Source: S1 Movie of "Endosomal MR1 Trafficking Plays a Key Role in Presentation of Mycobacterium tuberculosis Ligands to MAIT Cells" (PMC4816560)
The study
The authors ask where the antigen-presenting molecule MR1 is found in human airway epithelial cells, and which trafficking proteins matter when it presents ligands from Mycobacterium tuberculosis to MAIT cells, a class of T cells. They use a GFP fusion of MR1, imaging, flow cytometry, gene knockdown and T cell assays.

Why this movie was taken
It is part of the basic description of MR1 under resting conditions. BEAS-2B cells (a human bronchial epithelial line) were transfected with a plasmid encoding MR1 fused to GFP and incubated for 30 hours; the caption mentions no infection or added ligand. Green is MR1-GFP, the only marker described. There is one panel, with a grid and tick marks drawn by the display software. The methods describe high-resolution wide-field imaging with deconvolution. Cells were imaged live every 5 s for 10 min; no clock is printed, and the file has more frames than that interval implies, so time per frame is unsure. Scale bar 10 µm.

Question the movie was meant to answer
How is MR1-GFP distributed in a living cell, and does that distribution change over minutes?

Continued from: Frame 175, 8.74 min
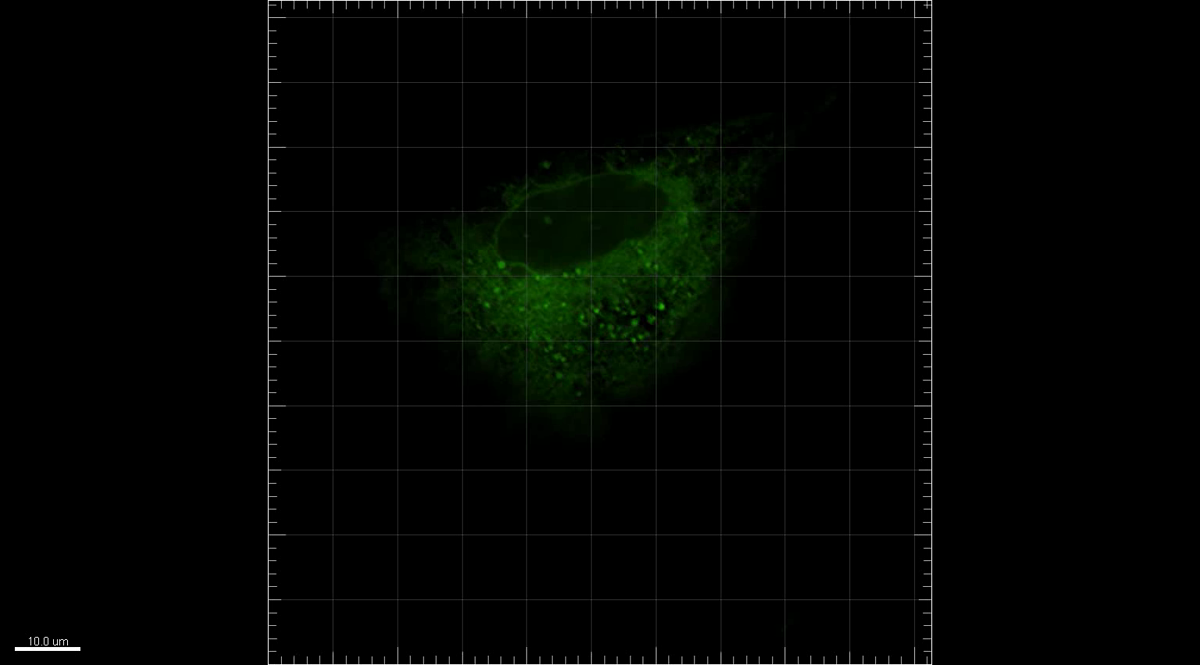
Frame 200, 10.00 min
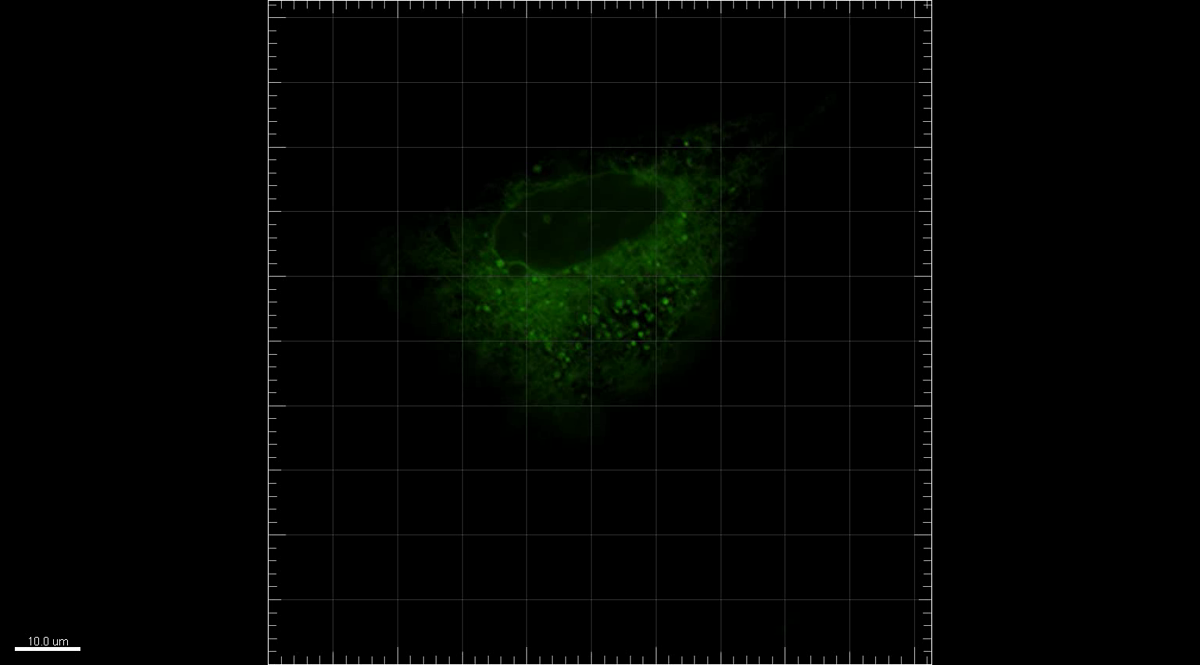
The cell ends the movie with MR1-GFP distributed much as it began: the ER-like pool dominates, and loosely held vesicles rearrange around a stable region. In the main group, the bright vesicle near the cell's flank stepped back toward the pair and then out again, ending just under 1 µm farther away, while its neighbours stay clustered in the mesh-poor pocket. They remain separate, which supports flexible tethering or crowding and gives no clear sign of fusion there.

The vesicle beside the arched nuclear envelope has held its place for over a minute to within about half a micrometre, so a lasting contact with the ER or cytoskeleton near the nucleus is plausible. Across the nucleus, the compact vesicle has moved about 1.5 µm toward the cell's thin end, in small steps that could be followed throughout. The MR1-poor gap in that thin end, present in changing shapes since the start, is now a narrow wedge; an unlabelled organelle or a local thinning of the cell could keep ER out of it.

By now total MR1-GFP signal has fallen by about a third, and the vesicles have dimmed roughly in step with the mesh, as expected for bleaching. Thus, at rest, carriers move within seconds to minutes without clear net transfer between pools. With no surface build-up, the movie shows no export wave, though it cannot exclude balanced secretion and recycling.

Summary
MR1 is made in the ER and, in other work, stays largely inside cells until it captures a microbial metabolite. In this resting bronchial epithelial cell, MR1-GFP marks an ER-like mesh continuous with the nuclear rim, plus bright vesicles clustered on one side of the nucleus, probably late endosomal or lysosomal; in BEAS-2B cells overexpressing MR1, much intracellular MR1 lies in Rab7- and LAMP1-bearing compartments (PMC7699632). From 0 to 0.4 min, ER-like strands were redrawn within seconds, while most vesicles held their places and a few moved by about a micrometre (the match at 0.25 min is a repeated exposure). From 2.26 to 5.33 min, small carriers came and went around a stable pair of large vesicles. The kymograph supports this: one large vesicle leaves a nearly level track, while a bright neighbour wanders slowly and twice drops out. By 7.34 min one of the pair had shifted by nearly 1 µm. Between 7.5 and 7.9 min two vesicles came together beside the nuclear envelope, and one bright spot stayed there to the end. Throughout, ER-like MR1 predominated, while the whole cell dimmed by about a third, probably from bleaching.

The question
The movie answers the question partly. MR1-GFP is distributed between a dominant ER-like network and discrete vesicles, clear at 0.00, 2.26, 7.34 and 10.00 min. Over ten minutes the overall pattern persists while individual vesicles and ER-like strands rearrange; the frames at 0.20 and 0.40 min show the fast changes, and the kymograph shows slower drift. Mesh and vesicles dim roughly in step, and no frame shows clear net transfer between pools or build-up at the cell edge. Compartment identities are unproven in this cell, although in the paper's companion movie nearly all MR1-GFP vesicles coincide with a lysosome reporter. The cells there show many vesicles and little mesh, so one overexpressing cell in one focal plane may not be typical. Low surface MR1 and balanced secretion and recycling cannot be excluded. The file holds only about 84 distinct exposures, so times and speeds are approximate.

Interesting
First, the large vesicles occupy a pocket poor in ER-like mesh, which widened slightly in the first four minutes and then kept its size. Crowded late endosomes, or an unlabelled organelle such as the Golgi, may exclude ER. The pocket is clear; its cause is a guess. Imaging with LAMP1, Golgi and independent ER markers in three dimensions would test this.

Second, a bright vesicle drifted about 2 µm toward the large pair between 1.2 and 3.2 min, roughly 1 µm per minute and far slower than typical sustained motor runs. This suggests tethering or opposing motors; other work shows that SNX19 tethers endolysosomes to the ER and reduces their motility (PMC8316374). Confidence is good for that stretch, but losses at about 3.3 and 6.7 min leave later identity uncertain. Faster tracking with labelled microtubules, then nocodazole, could separate these.

Third, the nuclear envelope arches over an MR1-poor pocket that is shallow at 2.26 min and deep by about 4.4 min, as the nucleus creeps about 1 µm away from the vesicle-rich cytoplasm. Vesicles stopped at the pocket's edge twice, from about 5 to 6.5 min and from 7.9 min to the end. The pocket and the repeated stops are clear; an ER–endosome contact, and fusion of the two vesicles that met there, are speculative. Lamin labelling and correlative electron microscopy would test the contact, and two-colour vesicle labelling the fusion.

